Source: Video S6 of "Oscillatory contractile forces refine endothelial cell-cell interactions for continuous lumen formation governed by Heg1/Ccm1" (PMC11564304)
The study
The authors film endothelial cells in living, anaesthetised zebrafish embryos while neighbouring sprouts join to form the dorsal longitudinal anastomotic vessel (DLAV). They compare wild-type embryos with mutants of heg1, krit1 (ccm1) and rasip1, and ask how actomyosin and blood flow act on cell-cell contacts and lumen formation. In each sprout the leading cell is called the tip cell and the cell behind it the stalk cell. A luminal pocket is a patch of apical membrane between two cells, bordered by cell junctions.

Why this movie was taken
It is the wild-type reference for matching heg1 and krit1 mutant movies. Single panel. Green is Cdh5-Venus, a live reporter of VE-cadherin at endothelial cell-cell junctions; apical membrane and myosin are not labelled. Confocal imaging, 40x water objective, from about 30 hours post-fertilization. The printed clock runs from 00:00 to 83:20, read here as min:s, about 3 min 20 s per frame over 26 frames. No scale is given.

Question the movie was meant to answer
How do the size and shape of the junctions outlining stalk-tip and tip-tip contacts change over time in a wild-type embryo?

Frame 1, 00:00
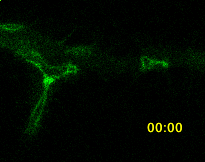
At about 30 hpf, endothelial sprouts between the somites have climbed to the dorsal side of the embryo, where their tip cells branch along the body axis and meet neighbours to build the DLAV. VE-cadherin, reported by Cdh5-Venus, holds the cells together where they touch. From other work, a new contact starts as a spot and opens into a junctional ring around a patch that becomes apical; rings then lengthen and meet, so the cells overlap along a continuous tube. Heg1 and Krit1 bring Rasip1 to junctions, where it moderates contractility; without either, junctions become zigzag or contorted (PMC11550478). This wild-type embryo sets the normal course of ring growth and reshaping.

Here the network is only partly assembled. One sprout has a stalk bordered by two roughly parallel junctions, so its cells already share a long contact. These converge on a VE-cadherin-rich node, probably where the stalk's ring abuts the next one, and the sprout splits there into two arms. Both arms carry ragged, paired junctions, probably the stalk-tip contact, clearest as a loop on one arm. Farther along the DLAV path beyond that arm lies a small, isolated junction, open at one end and pinched at the other, probably a young tip-tip contact. Faint Cdh5-Venus fills the stretch between them, so a tip-cell body without junctions likely spans it. A third narrow ring on the opposite side of the sprout is cut off by the field edge. Whether any loop encloses a lumen cannot be told without an apical marker.

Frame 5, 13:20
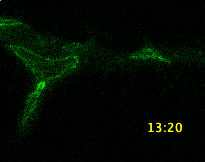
The endothelial cells are enlarging their shared contacts, most clearly at the top of the sprout. The junctional lines of the two arms, narrow and ragged at first, spread apart step by step until VE-cadherin outlines one broad, three-cornered patch across the fork. The cells are probably extending junctions over each other with actin-driven protrusions, though lumen pressure could also push the ring open; neither actin nor apical membrane is labelled. In other DLAV recordings, VE-cadherin- and actin-rich lamellipodia emerge from junctions along the vessel axis in pulses of about 6 min (PMC6119192), which frames 3 min 20 s apart would barely resolve.

The VE-cadherin-rich node loses about 40% of its bright signal and ends as a small elongated ring at the stalk's top, perhaps as a compact contact opens.

The tip-tip contact lengthens by about 40%, mainly toward the sprout. Its blunt, open end draws out to a point, giving a spindle with a raised middle, although some rotation could contribute. This extension narrows the junction-free gap by about a fifth, while the facing end of the stalk-tip ring hardly advances. The two contacts remain separate.

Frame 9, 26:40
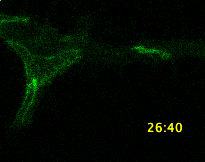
The endothelial cells at the top of the sprout keep widening their shared contact, now mainly at its base. The three-cornered patch met the stalk at a narrow pinch, but that neck broadens, mostly after clock 20:00. The outer junction of one arm now bends smoothly into one side of the stalk, and the stalk's two junctions stand farther apart. The small ring at the neck has lost its clear outline, leaving a short VE-cadherin-rich streak. Probably stalk and tip cell are lengthening their overlap so that neighbouring rings join, though turning of the stalk could also separate its borders. Without an apical marker, a continuous lumen cannot be inferred.

The tip-tip contact stops growing and fluctuates. It shortens by about a sixth by 23:20, chiefly as its sprout-facing end draws back, then recovers nearly its former length by 26:40. Its raised middle meanwhile flattens into a thin, slightly more intense line with a small loop at the far end. VE-cadherin may be concentrating as actomyosin narrows the ring, or the ring may be turning edge-on. The gap widens and narrows again with this fluctuation, so the approach of the two contacts has stalled.

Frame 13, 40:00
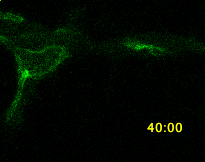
The endothelial cells now resolve the top of the sprout into a more compact junctional ring, set off from the stalk rather than merging with it. By clock 30:00 a VE-cadherin-rich cap joins the stalk's two junctions; it then condenses into a knot, while those junctions draw together into almost a single line by 36:40. This weakens the earlier reading that neighbouring rings were joining at the neck. Actomyosin tension could be gathering junctions there, or the stalk may be turning so that its borders overlap.

The ring's lower border bows outward, and by 40:00 its corner on the arm away from the tip-tip contact rounds off, leaving a separate junctional fragment farther along that arm. The ring has probably shortened there, by remodelling or partial detachment. A rounder outline would fit inflation, but lumen pressure cannot be judged here.

The tip-tip contact stays elongated, its far-end loop slightly more open, which argues against steady collapse. Both contacts shift together, probably tissue drift, and the gap between them does not close.

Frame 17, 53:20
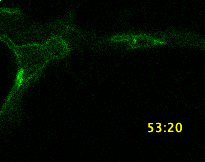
The tip cells reopen and then lengthen their shared contact, so it again looks like a ring. Its single VE-cadherin-rich line separates into two borders by clock 43:20. The ring then extends, almost entirely toward the sprout, until it is about a third longer, with a bright spot midway. This makes the earlier narrowing look transient or due to an edge-on view. The cells are probably spreading their overlap by protrusion, and the spot may be a junctional bridge, a fold, or a point where the two borders cross in a twist. The gap to the stalk-tip ring shrinks by about a quarter but does not close.

The stalk-tip ring also extends toward the stalk. Its bowed lower border straightens and slides down past the VE-cadherin knot, which stretches along one side of the neck. The neck is broad again, so the earlier separation from the stalk did not last; turning remains possible.

The opposite end of the ring rounds into a bulb with little advance. On the other arm, the apparently detached fragment is again continuous with the ring's corner, arguing against lasting detachment.

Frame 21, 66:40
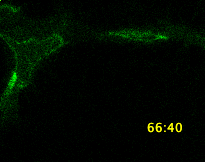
The endothelial cells reshape the stalk-tip ring more than they enlarge it. The bulb on the arm facing the tip-tip contact narrows to a VE-cadherin-rich point by clock 60:00-63:20, then blunts slightly, while the lower border pulls almost straight from this end to the neck. Tension along the junction could do this, so the bulb was probably not steady inflation.

At the neck, the VE-cadherin knot briefly opens into a small loop at 60:00, then condenses into a streak along one side. By 66:40 a smaller VE-cadherin patch faces it across a broad neck, marking the ring's lower corner. The cells are probably still extending their overlap toward the stalk, though turning could also separate these borders.

The tip-tip ring becomes a slimmer spindle, holding its length until 63:20 and then gaining about a tenth. VE-cadherin spots appear on its lower and then its upper border near mid-length, but no bright mid-ring cluster is left at 66:40, favouring transient folds or clusters over a lasting bridge. VE-cadherin instead concentrates at the end away from the sprout, where the two borders come together. The gap between the contacts is no smaller, so their approach has stalled again.

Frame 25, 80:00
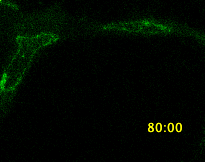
The endothelial cells redistribute the stalk-tip contact, withdrawing it from one arm while lengthening it along the stalk. On the arm away from the tip-tip contact, the ring's extension pulls back between clock 66:40 and 76:40, rounds into a small lobe, then becomes a blunt corner. The ring no longer spans both arms equally, so its earlier three-cornered shape was transient. The junction is probably shortening there under actomyosin tension, though rotation or a change in depth could hide part of the arm.

At the stalk end, the small VE-cadherin patch becomes a continuous curved border by 73:20, joined to the bright streak. This closes the ring and supports a real overlap between cells over turning alone. The streak opens briefly at 70:00 but stays bright until 76:40; at 80:00 the edge of the view cuts into it, so its later dimming cannot be read as loss of VE-cadherin.

The tip-tip ring lengthens by about 15% by 70:00, mainly toward the sprout, then holds that length. VE-cadherin patches dot its interior and borders until 76:40, perhaps folds or short-lived bridges, before it broadens into an arched spindle. The gap narrows at 70:00 but reopens as the facing end of the stalk-tip ring moves back with the sprout, so these contacts enlarge and remodel without yet joining.

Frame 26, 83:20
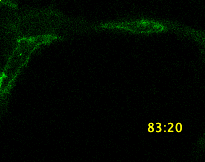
The endothelial cells narrow the part of the stalk-tip ring on the arm facing the tip-tip contact while keeping their long overlap along the stalk. The open bulb there at 80:00 becomes a slim, tapered point with VE-cadherin signal across it, and its two borders lie closer together. Tension could be drawing them in, or the ring may be tilting edge-on; one frame cannot separate these. The stalk end has drifted onto the edge of the view, so its shape can no longer be judged.

The tip-tip ring barely changes in length but becomes lopsided, with a rounded loop at its far end and a thin tail toward the sprout. The gap is at most slightly smaller, partly through drift, so the contacts have not joined.

Over 83 min, then, this wild-type embryo shows both contacts elongating overall, the tip-tip ring to a little over twice its starting length, through repeated widening, narrowing and local withdrawal rather than steady expansion. Full conversion of a DLAV segment to continuous paired junctions takes about 3 h elsewhere (PMC6119192), so separate rings are expected here. Protrusion balanced by actomyosin tension would explain the course, but neither was imaged, and lumen formation remains unresolved.

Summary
VE-cadherin holds endothelial cells together where sprouts meet. In other work, spot-like contacts open into junctional rings that lengthen until cells overlap along a tube. This wild-type embryo keeps reshaping two such rings. At 00:00 the sprout branches at a VE-cadherin-rich node, and a small tip-tip contact lies farther along the DLAV path. By about 13 min the probable stalk-tip contact spreads into a broad patch across both arms. Its neck to the stalk widens by 26:40, tightens into a knot by 36:40, and widens again by 53:20. Between 66:40 and 76:40 the contact withdraws from one arm while extending along the stalk, ending as a bent ring that narrows on the other arm. The tip-tip contact lengthens, shortens briefly at 23:20, narrows to a line around 26:40, reopens by 43:20, lengthens until 70:00, and ends as a long, lopsided spindle. The two never join, as expected when a DLAV segment needs about 3 h to gain continuous junctions (PMC6119192). Protrusion working against actomyosin tension is a plausible driver, but neither was imaged.

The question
Partly answered. The tip-tip result is clearer: its ring lengthens a little over twofold (2.2- to 2.4-fold; compare 00:00, 53:20 and 83:20), with growth at 00:00-13:20, 43:20-53:20 and 63:20-70:00 and a temporary narrowing around 26:40, and changes from a short, blunt contact to a slender spindle. The stalk-tip ring expands early into three corners (26:40), develops a bulb on one arm (53:20), then straightens (66:40) and becomes long and bent along the stalk (80:00). By hand tracing, its visible area grows until about 26:40 and then changes little, while its span from the facing arm to the stalk end roughly doubles between 13:20 and 80:00: it trades width for length. These figures are approximate because its starting limits are ambiguous, one arm and finally the stalk end are cut by the field edge, and rotation can mimic narrowing. One embryo without a scale cannot set normal rates, and lumen opening was not visible.

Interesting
1. The tip-tip ring grows mainly toward the sprout, while its far end stays almost in place and the sprout drifts away; the gap still shrinks by about 30%, in steps. One partner may protrude more, or tissue stretch may help. The asymmetry is fairly certain, its cause is not. Mosaic labelling of each tip cell with an actin reporter and tissue landmarks would test this.

2. VE-cadherin stays concentrated at the neck from the start to at least 77 min, first as a node, then, from about 40 min, as a knot, loop or streak along one side. It could be a load-bearing vertex where rings meet or a fold seen edge-on. In other wild-type embryos, myosin hotspots that gather VE-cadherin along junctions disperse quickly (PMC11550478), so one such pulse would not explain it. Persistence is fairly sure, meaning uncertain. Volumetric imaging with myosin, followed by laser cutting, would separate these.

3. The stalk-tip contact withdraws from one arm while extending along the stalk, suggesting junction is redistributed between branches. Confidence is moderate, since depth changes could hide the arm. Photoconvertible VE-cadherin in full z-stacks would show whether protein moves or is replaced.

